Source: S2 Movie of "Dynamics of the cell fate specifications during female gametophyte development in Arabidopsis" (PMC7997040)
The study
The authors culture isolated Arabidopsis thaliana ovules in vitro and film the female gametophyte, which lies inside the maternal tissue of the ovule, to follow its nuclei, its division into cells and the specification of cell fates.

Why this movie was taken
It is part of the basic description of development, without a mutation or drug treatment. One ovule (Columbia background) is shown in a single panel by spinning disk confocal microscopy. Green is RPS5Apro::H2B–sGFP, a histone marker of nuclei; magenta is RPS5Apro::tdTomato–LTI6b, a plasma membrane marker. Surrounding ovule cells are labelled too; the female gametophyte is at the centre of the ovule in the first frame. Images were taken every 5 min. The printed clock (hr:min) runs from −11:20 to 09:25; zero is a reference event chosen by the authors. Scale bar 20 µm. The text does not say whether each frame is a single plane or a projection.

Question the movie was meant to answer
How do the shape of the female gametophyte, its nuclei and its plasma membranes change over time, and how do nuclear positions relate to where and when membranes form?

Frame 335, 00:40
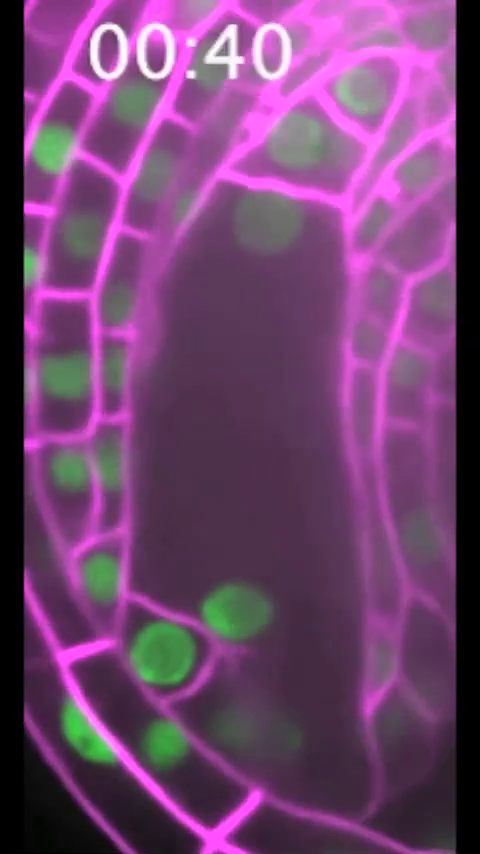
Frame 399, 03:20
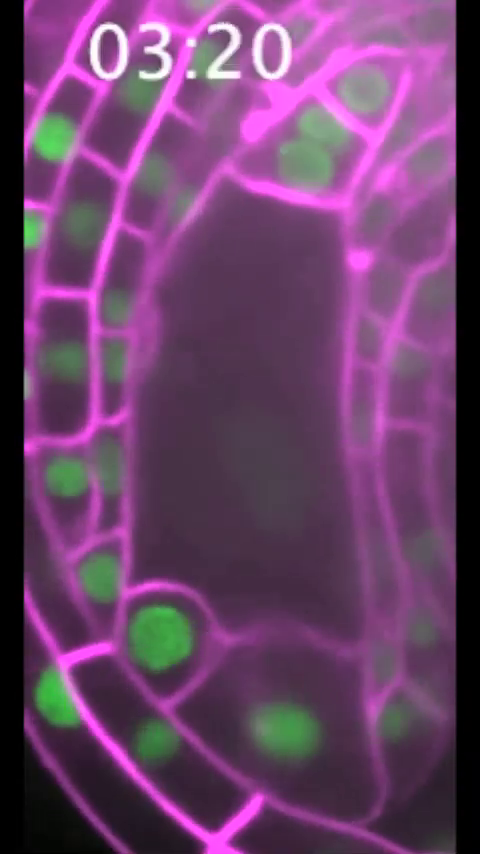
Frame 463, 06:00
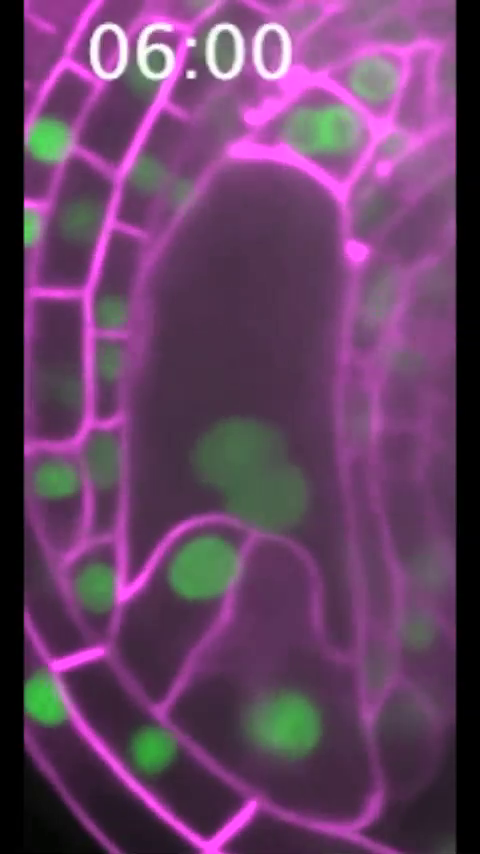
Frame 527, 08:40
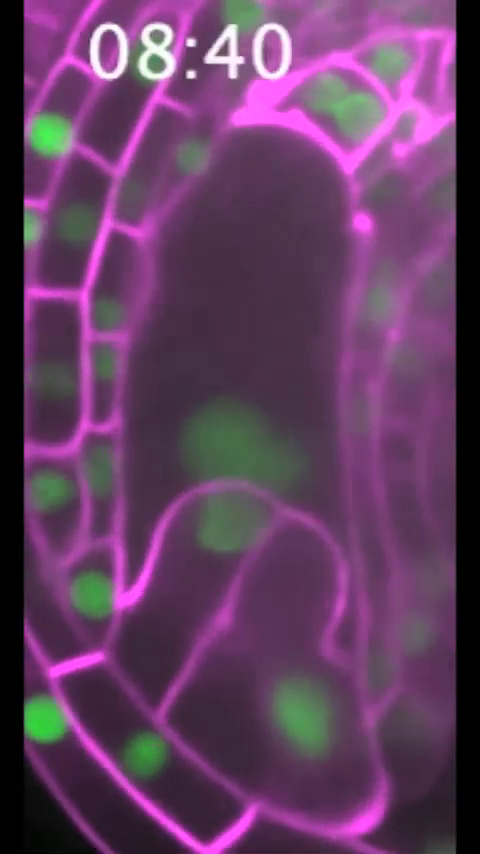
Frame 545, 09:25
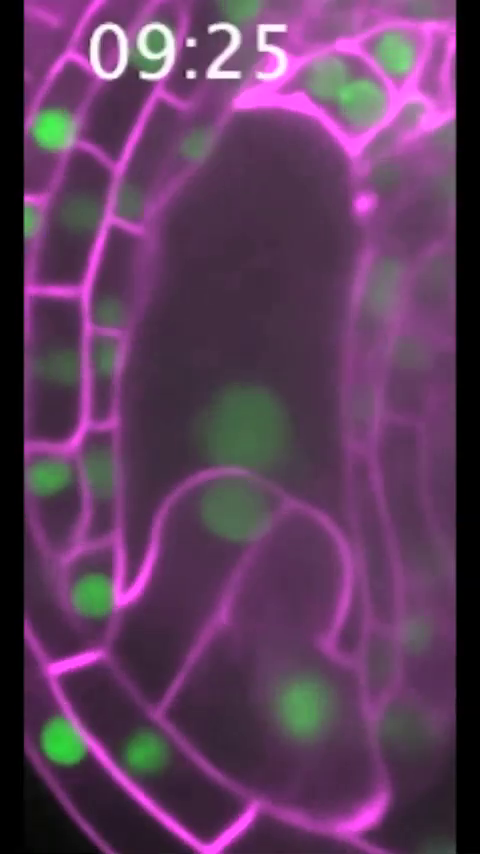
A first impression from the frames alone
A persistent node on the antipodal boundary suggests that growth is confined to the side facing the central cell. Seen: at 04:05 the three-way junction of first antipodal, neighbour and central cell carries a bright LTI6b spot, which becomes a short bright patch by 04:40. From about 06:00 a small bright kink stays at nearly the same place on the shared membrane to the end. The stretch from the maternal base to this kink hardly changes after 04:40, while the free junction moves several micrometres further into the central cell and both cells dome. Inference: the kink may be the remnant of the old junction. The basal wall would then be fixed, with new boundary added only beyond it, by zippering of two bulging membranes or by apically restricted expansion. This is more specific than uniform turgor swelling. The kink could instead be the edge of an out-of-plane wall between the other two antipodals.

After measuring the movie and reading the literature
Egg cell wall lengthens beyond one fixed point
In one filmed plant ovule, the boundary between the egg cell and a helper cell lengthened almost only beyond a small bright mark that stayed about 10 micrometres from the maternal tissue, although a second ovule did not show such a mark.

The main limits come first. The fixed node was measured in one ovule and was not found in the only other testable one. An out-of-plane wall lies at the same height as the node, and without the z-stack the two cannot be separated.

The cells were misnamed by the first reader. The bottom of the movie is the micropylar end, and Fig 2A labels them egg cell and synergid; the antipodals are at the top. The event is the chalazal elongation of egg and synergid that the paper reports, starting 3.7±0.7 h after cellularization.

The observation holds in this ovule. A bright membrane spot appears at the egg-synergid-central cell junction around frames 411-415 and spreads into a patch as the junction advances. A small kink remains. Its distance from the maternal base is 10.35, 10.00 and 10.09 µm in three windows from frame 447 to the end, while the whole wall grows from 16.2 to 21.8 µm (slopes -0.03 and 1.18 µm/h). Proportional stretching is excluded for that period. The egg's lateral attachment stays fixed while its dome rises about 10 µm.

The link to the old junction is imperfect. The spot began 8.2-8.4 µm from the base, so the final kink lies about 1.5 µm farther out. A blurred sheet, probably the tilted wall between the synergids, leaves the shared wall at the kink's height, agreeing within 0-0.7 µm in four periods. The kink may be a three-cell edge rather than a scar. Confined growth could still hold, because that edge may have ended at the old junction.

The second ovule, in S3, gives mixed evidence. It has the junction spot before elongation, and its shared wall lengthens from 58.6 to 88.2 px while a brightness step stays 25-30 px from the base and a synergid collar kink holds at 21.0±0.7 px late on. But that step is not at the old junction, the brightest point slides from 40 to 60 px, and there is no compact node. S6 shows a similar bulge by eye only.

The paper describes the elongation and plots its timing; in the text passages, figures and four supplementary PDFs I examined it does not measure wall segments or mention the spot or kink. Electron microscopy elsewhere finds walls thinning chalazally and a discontinuous egg-central cell boundary, which makes preferential expansion of that face unsurprising.

What is seen is a boundary that lengthens distal to a fixed point in one ovule. What is inferred is growth confined to the central-cell side. The node's origin and the mechanism are untested.

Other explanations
(a) The node is where a tilted wall, probably between the two synergids, meets the egg wall. For: a sheet runs from the wall near the node through the synergid and matches the node's height to 0-0.7 µm in all four periods. Against: the node arises from the junction patch. Within the plateau the frame-to-frame correlation of sheet and node is weak (r 0.41 and -0.14), which is uninformative because both barely move. About 45%. It is compatible with confined growth if that three-cell edge ended at the old junction.
(b) Proportional stretching of the whole wall. Rejected for frames 447-545 in this ovule (-0.03 vs 1.18 µm/h). About 3%. Before then the basal part did gain about 1.5 µm.
(c) Drift, bleaching, splicing or duplicated frames. Registration, stationary attachment and regular duplicate pairs argue against it. About 2%. A slow change of focal plane is not excluded.
(d) General turgor swelling with a stiff base: a mechanical form of confined growth, not distinguished here.

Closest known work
Nearest: PMC7997040 (opened, source): same cells, elongation toward the chalaza and its timing. Left as new: the segmental measurement in one ovule (base to node constant, beyond it lengthening) and the junction spot, seen in two ovules. PMC11828830 (opened at keyword passages): electron microscopy of Arabidopsis egg apparatus, synergid walls thinning chalazally and a discontinuous egg-central cell boundary; a plausible structural reason, static, no growth mapping. PMC5756285 (opened at keyword passages): Sedum embryo sac ultrastructure, no growth mapping. PMC5599461 (not opened, abstract opening only): molecular movement from central cell to egg apparatus. Seven searches returned no paper mapping growth along this wall; they cover open titles and abstracts only, and older ultrastructure papers were not reachable.

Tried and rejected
The antipodal identity is rejected by Fig 2A. An unconstrained row-by-row ridge trace jumped to the egg dome and was replaced by a minimal-cost path. The first script failed on an import. The S3 kymograph found the junction spot and wall lengthening but no compact node; a repeat found a nearly fixed step, not at the old junction, and a brightest point that slides distally. The automatic S3 collar kink detector caught other bends before about frame 120 (31-44 px), so only frames 137-161 are used as a measured collar position. S3 resolution is lower and its scale bar was not found, so S3 values are in pixels. The sheet-versus-node test came out in favour of the out-of-plane rival. My earlier count of eight searches was wrong; it was seven.

